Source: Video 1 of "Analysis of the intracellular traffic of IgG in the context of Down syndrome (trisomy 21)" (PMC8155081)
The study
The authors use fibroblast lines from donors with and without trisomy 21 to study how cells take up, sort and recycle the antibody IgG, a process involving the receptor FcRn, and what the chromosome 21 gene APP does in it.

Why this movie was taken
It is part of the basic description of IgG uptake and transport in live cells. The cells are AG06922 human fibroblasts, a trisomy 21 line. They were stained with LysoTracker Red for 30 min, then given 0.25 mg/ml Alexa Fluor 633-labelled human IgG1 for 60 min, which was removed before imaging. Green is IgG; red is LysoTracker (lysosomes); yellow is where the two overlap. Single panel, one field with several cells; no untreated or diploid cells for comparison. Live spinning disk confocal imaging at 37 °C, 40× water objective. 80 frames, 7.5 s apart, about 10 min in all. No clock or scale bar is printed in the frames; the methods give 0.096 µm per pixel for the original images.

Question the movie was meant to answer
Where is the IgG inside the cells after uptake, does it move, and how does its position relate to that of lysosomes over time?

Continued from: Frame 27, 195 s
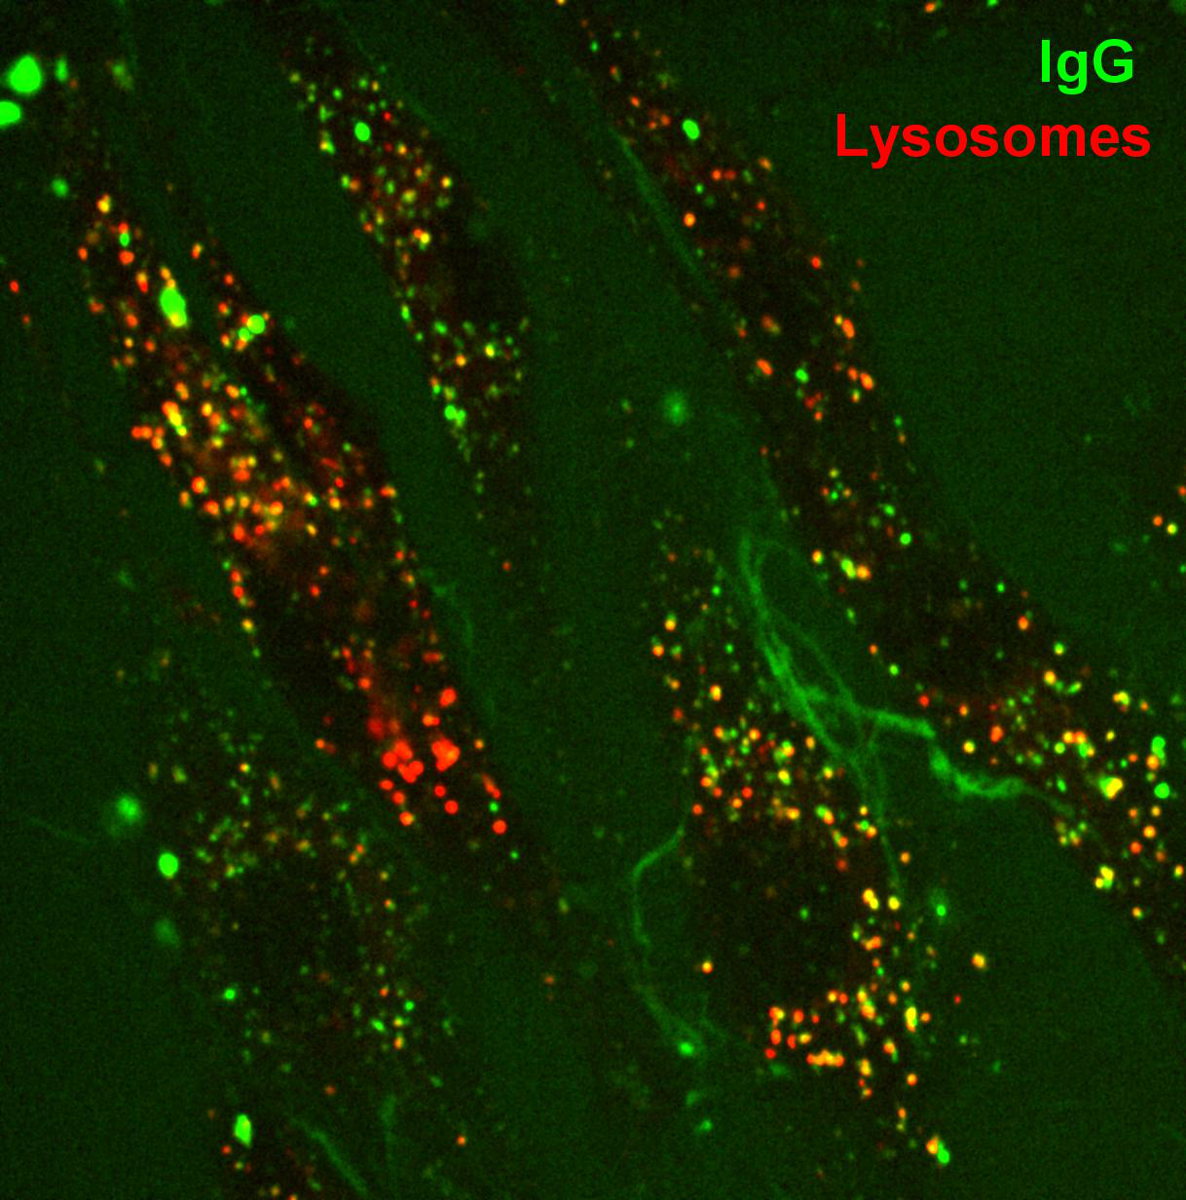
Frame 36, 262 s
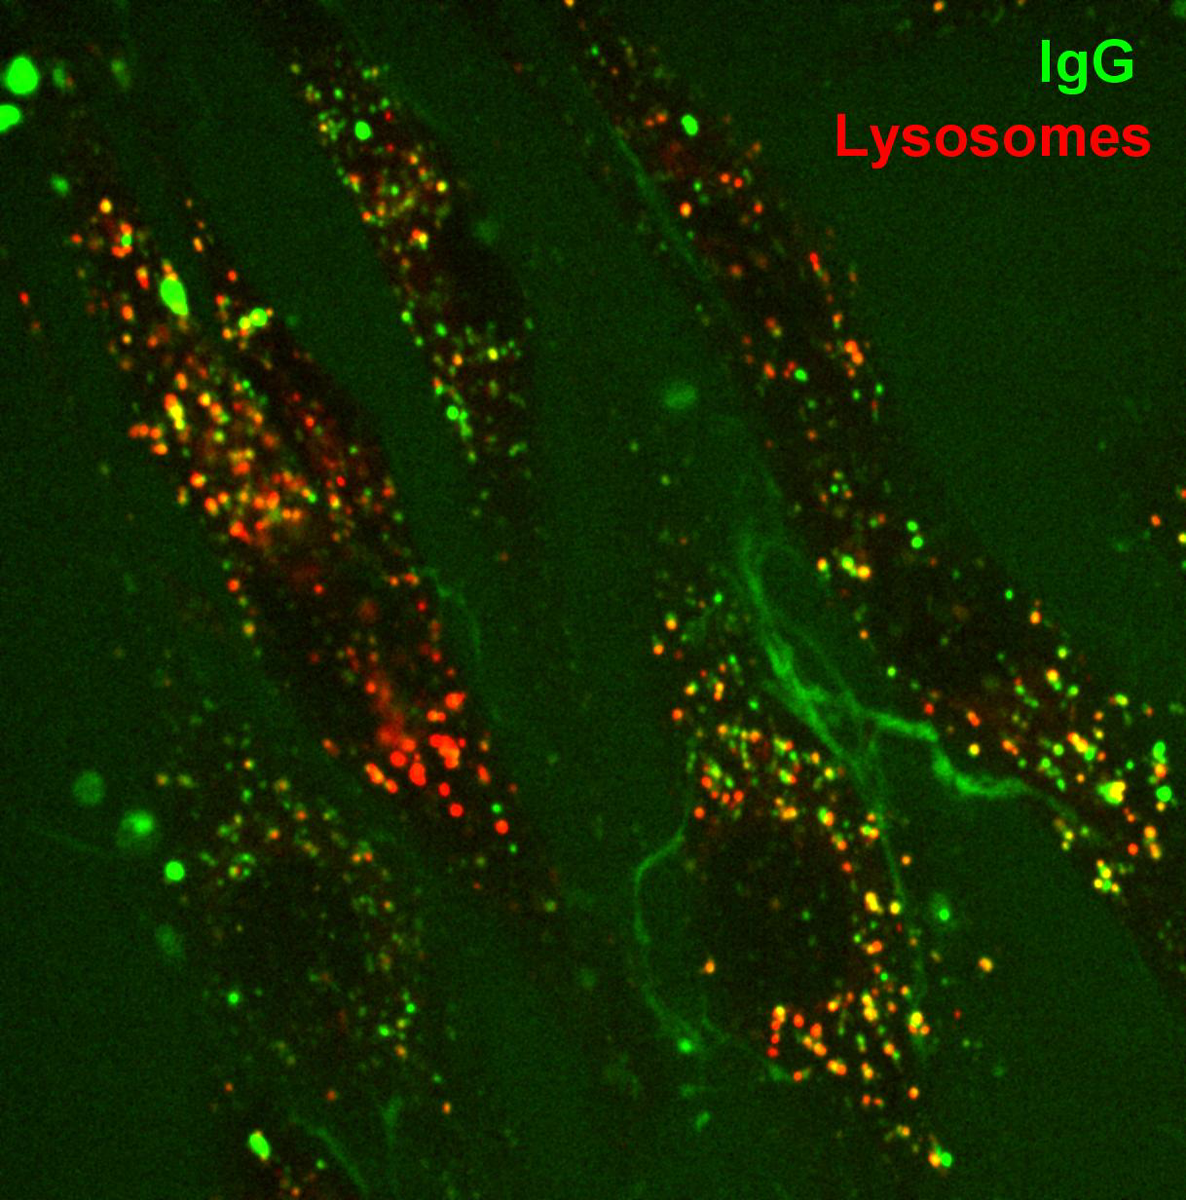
The acidic organelles of the LysoTracker-rich fibroblast are separating again, so some of the crowding at 195 s was reversible contact rather than fusion. Their tight clump persists to about 225 s, then loosens into several distinct, rounded bodies by 262 s; a neighbouring clump stays packed. Brief docking between pauses in transport would explain this, though fusion of individual pairs is not excluded. All remain IgG-poor.

In the same cell, the arm's outward relaxation is at its clearest: the large IgG body moves farther out, and the mixed organelles in the middle of the arm and beside the nucleus shift the same way by about half as much. The organelles at the tip show little common movement and the marginal acidic row holds. The compressed stretch between tip and nucleus is therefore lengthening again, without the tip being pushed out.

Around the nucleus of the cell beside the extracellular strands, mixed organelles break out of a short row and spread apart, keeping both labels: carriers change neighbours faster than cargo.

The blurred IgG body between cells shifts abruptly near 225 s and then dims, suggesting loosely attached material leaving focus.

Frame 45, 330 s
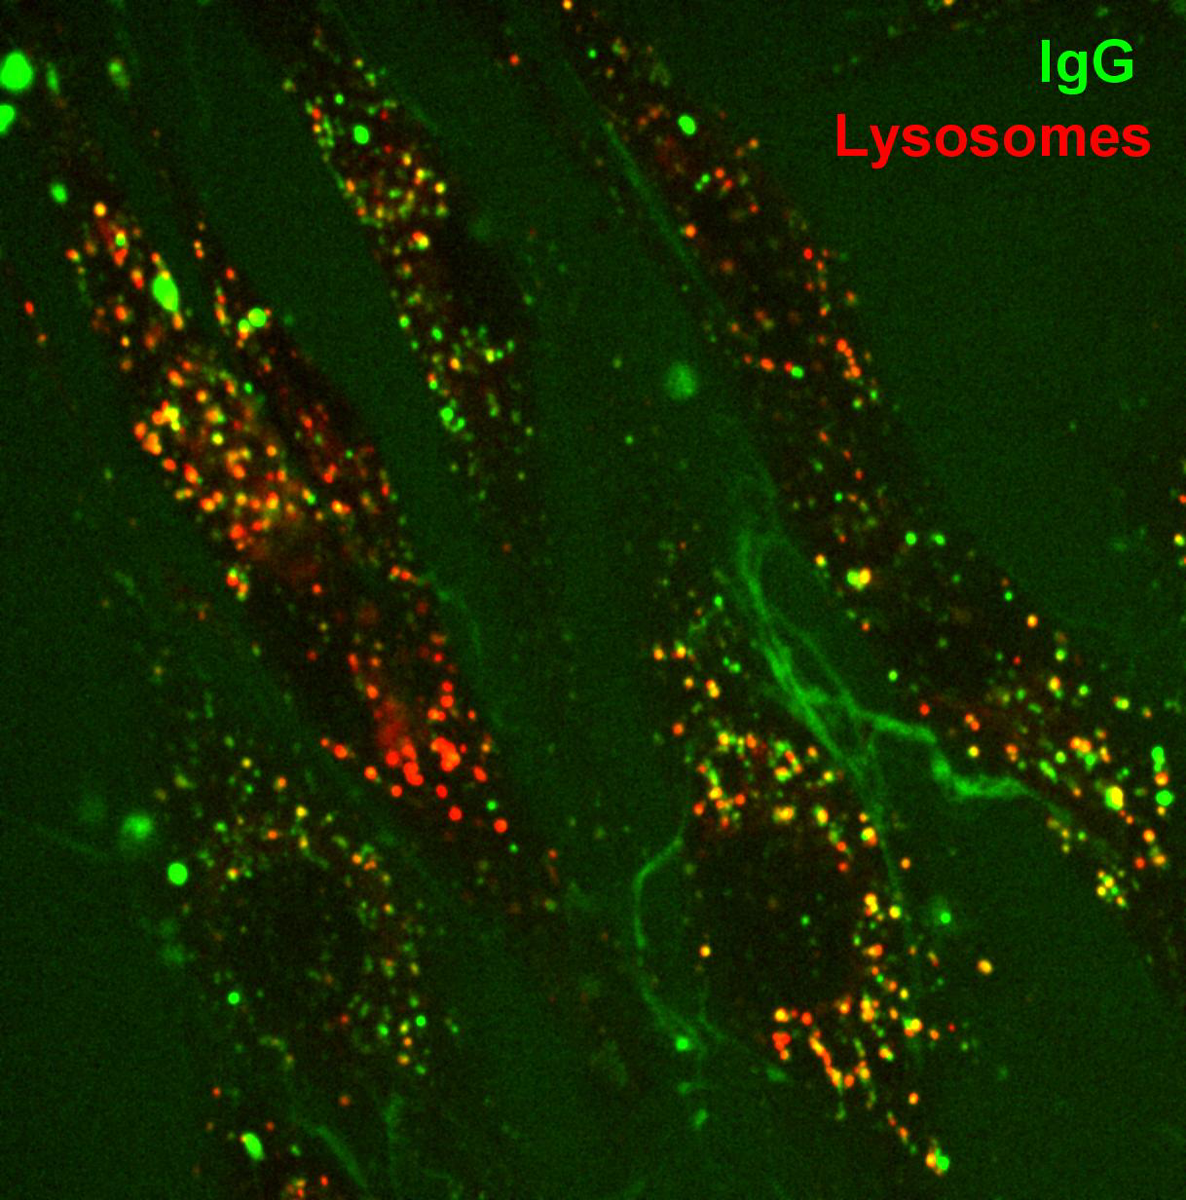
The middle of the LysoTracker-rich fibroblast's arm is still slowly relaxing, and its organelles keep regrouping without changing cargo. The large IgG body edges farther outward while the nuclear region holds still, supporting gradual release of tension. Beside the nucleus, by 300 s, small IgG-bearing puncta have gathered around an acidic organelle at the cell margin and stay there through 330 s. Such a grouping could allow contact or delivery, but chance docking would look the same, and no IgG transfer is visible. Beyond the nucleus, some acidic organelles separate into a short file along the cell edge while neighbours stay clumped and IgG-poor.

In the cell beside the extracellular strands, mixed organelles that had dispersed line up again in a curved chain by the nucleus, probably following shared microtubule tracks.

The blurred IgG body between cells brightens near 285 s, then reverses direction. It had therefore not left for good, and its back-and-forth wandering fits material loosely tethered to a surface.

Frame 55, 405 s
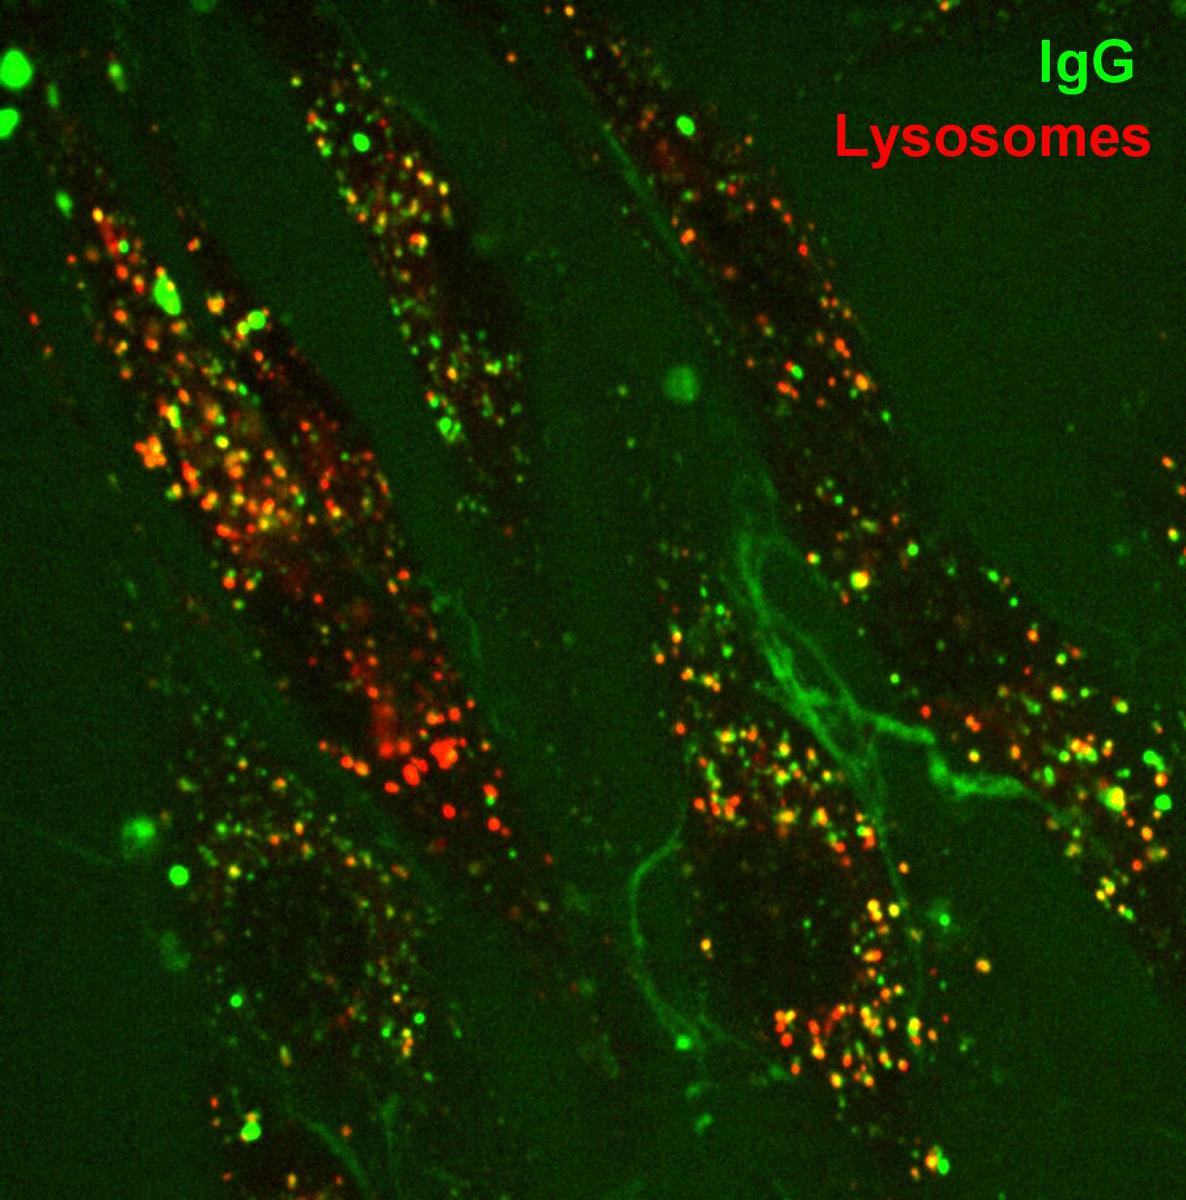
The outward relaxation of the LysoTracker-rich fibroblast's arm has stalled, and its tip now creeps inward again. The large IgG body ends close to where it was at 330 s, while organelles at the tip move slightly toward the nucleus; the adjoining arm stays still, but one neighbouring cell shifts similarly, so this is weak evidence of renewed retraction. At the tip, an elongated, diffuse LysoTracker-positive patch beside a small IgG punctum sharpens, probably acidic organelles coming into line or into focus.

At the arm's margin, acidic organelles gather into a compact clump by 368 s and remain together through 405 s, while an IgG-rich neighbour separates. They may be docking before fusion, but their boundaries are too close to tell. Beside the nucleus, the grouping noted at 330 s partly disperses from about 390 s: a mixed organelle leaves, but one IgG punctum stays against the acidic organelle. Contact has lasted over a minute without the acidic organelle lastingly gaining IgG. The acidic clumps beyond the nucleus remain IgG-poor.

In the cell beside the extracellular strands, the curved chain breaks into a broader cluster, keeping both labels. In the long neighbour, bunched acidic organelles spread along the cell edge, again consistent with intermittent microtubule transport.

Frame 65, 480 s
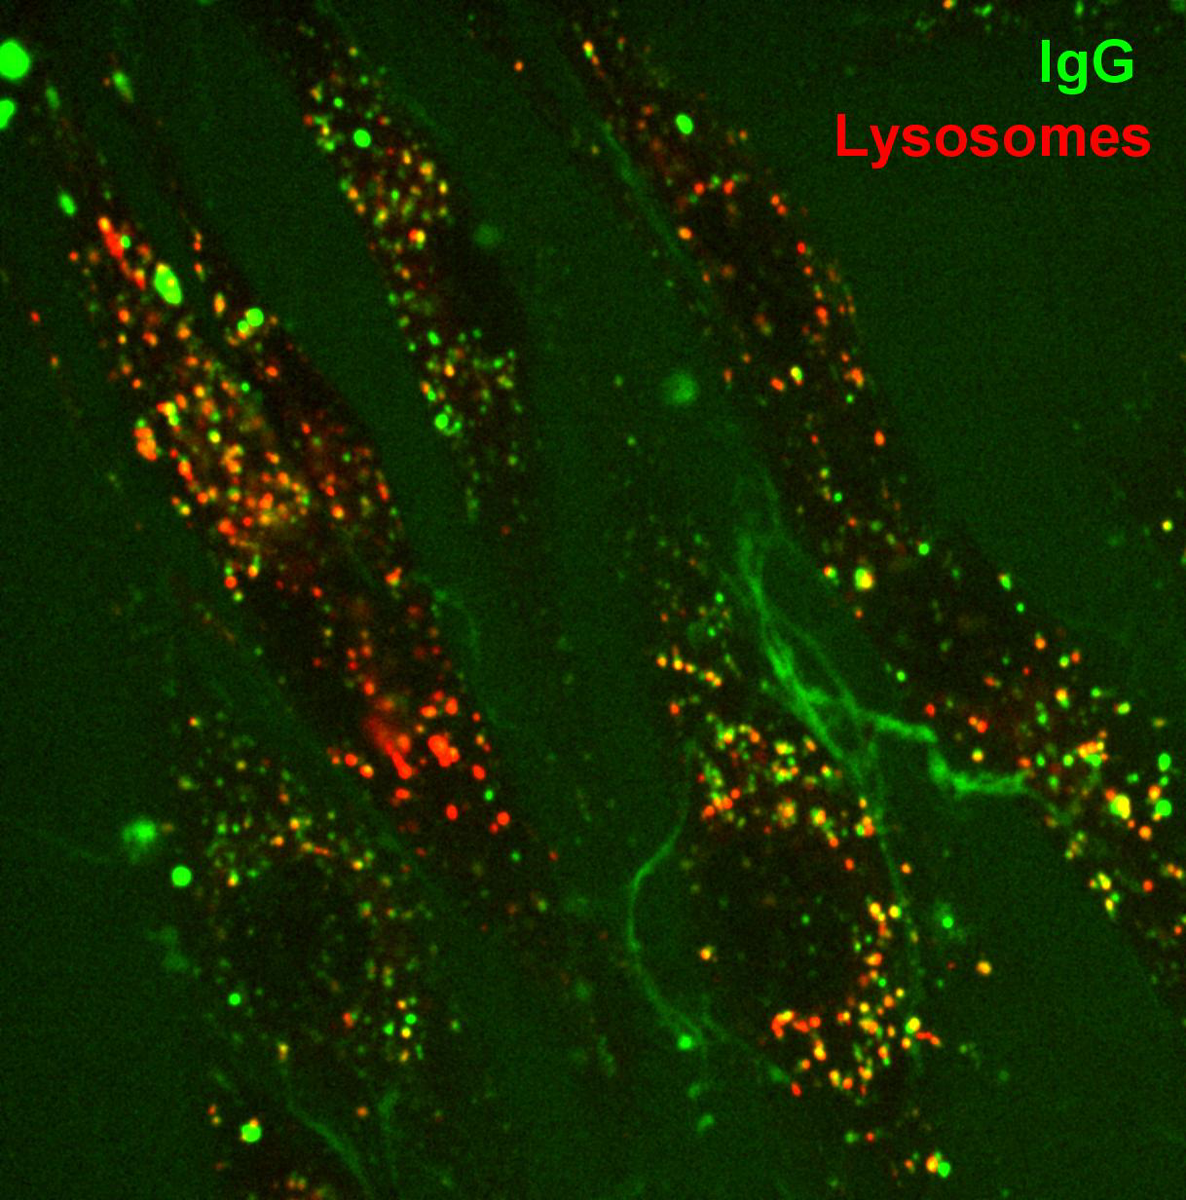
The LysoTracker-rich fibroblast's acidic organelles form two long, continuous-looking bodies, the strongest candidates so far for joined lysosomes. Beyond the nucleus, a sharp rod with a swollen end appears where rounded organelles lay at 405 s; it is present by 412 s and lasts through 480 s, so it is not a passing overlap. In HeLa cells, late endocytic organelles joined by small fusion pores look like an hourglass (PMC8186482), but at this resolution touching organelles in a row would look the same. The blurred patch beside it is probably other acidic organelles out of focus. Both stay IgG-poor.

At the arm's tip, the diffuse acidic patch condenses into a bright body by about 450 s, with the IgG punctum still separate at its side. LysoTracker signal there hardly rises overall, so organelles already present have probably drawn together or into focus. The tip creeps inward while the large IgG body shifts slightly outward, shortening the space between them.

The compact clump at the arm's margin stretches into a lobed group by 480 s, which argues against complete fusion. In the long neighbour, an acidic clump disperses while others spread along the edge.

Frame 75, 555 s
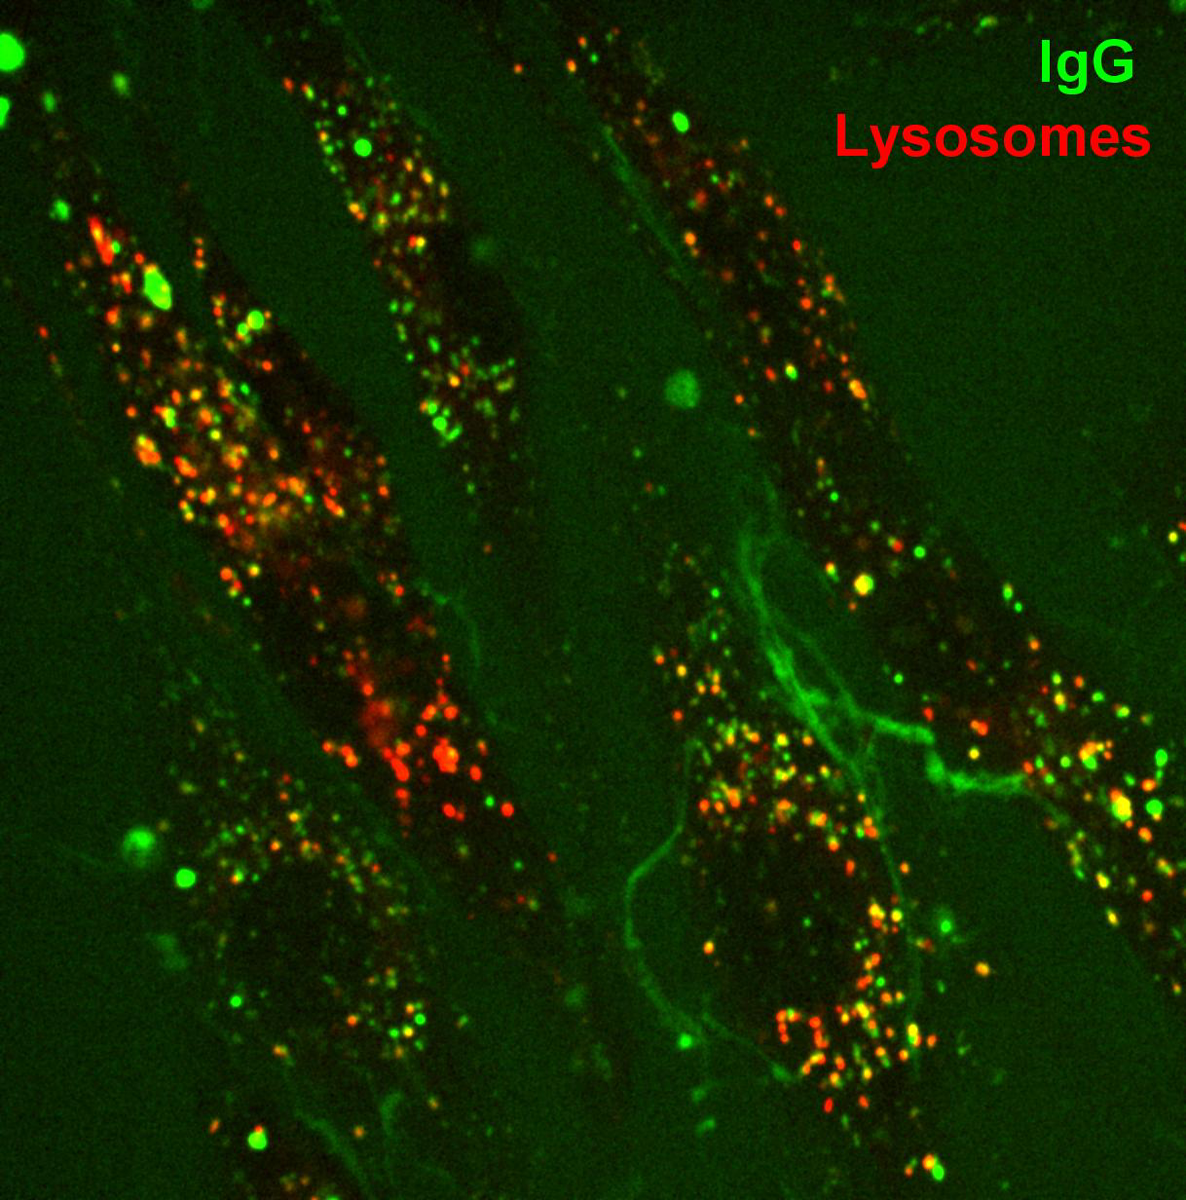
The LysoTracker-rich fibroblast shows that docking need not end in delivery. Beside its nucleus, the IgG punctum that has touched an acidic organelle since about 315 s leaves it between 532 and 540 s, and the acidic organelle is not clearly richer in IgG. A contact of over three minutes has ended without visible transfer, though a small amount could be missed. By 555 s a second acidic organelle from the same place starts along the nuclear margin, passing IgG puncta.

Beyond the nucleus, the rod-shaped acidic body persists through the interval, so its parts are either fused or firmly tethered; the blurred patch beside it is separate. The acidic body at the arm's tip also lasts, with its IgG punctum still at its side. At the arm's margin, the lobed group draws back into a compact clump.

From about 525 s the large IgG body and the tip's organelles swing sideways together, away from the adjoining arm, which hardly moves. They make little progress outward, so the arm is bending rather than relaxing further.

In the adjacent IgG-dominated cell, small IgG puncta close up against a larger IgG body that others already touched; no merger is visible. Mixed compartments elsewhere rearrange while keeping both labels.

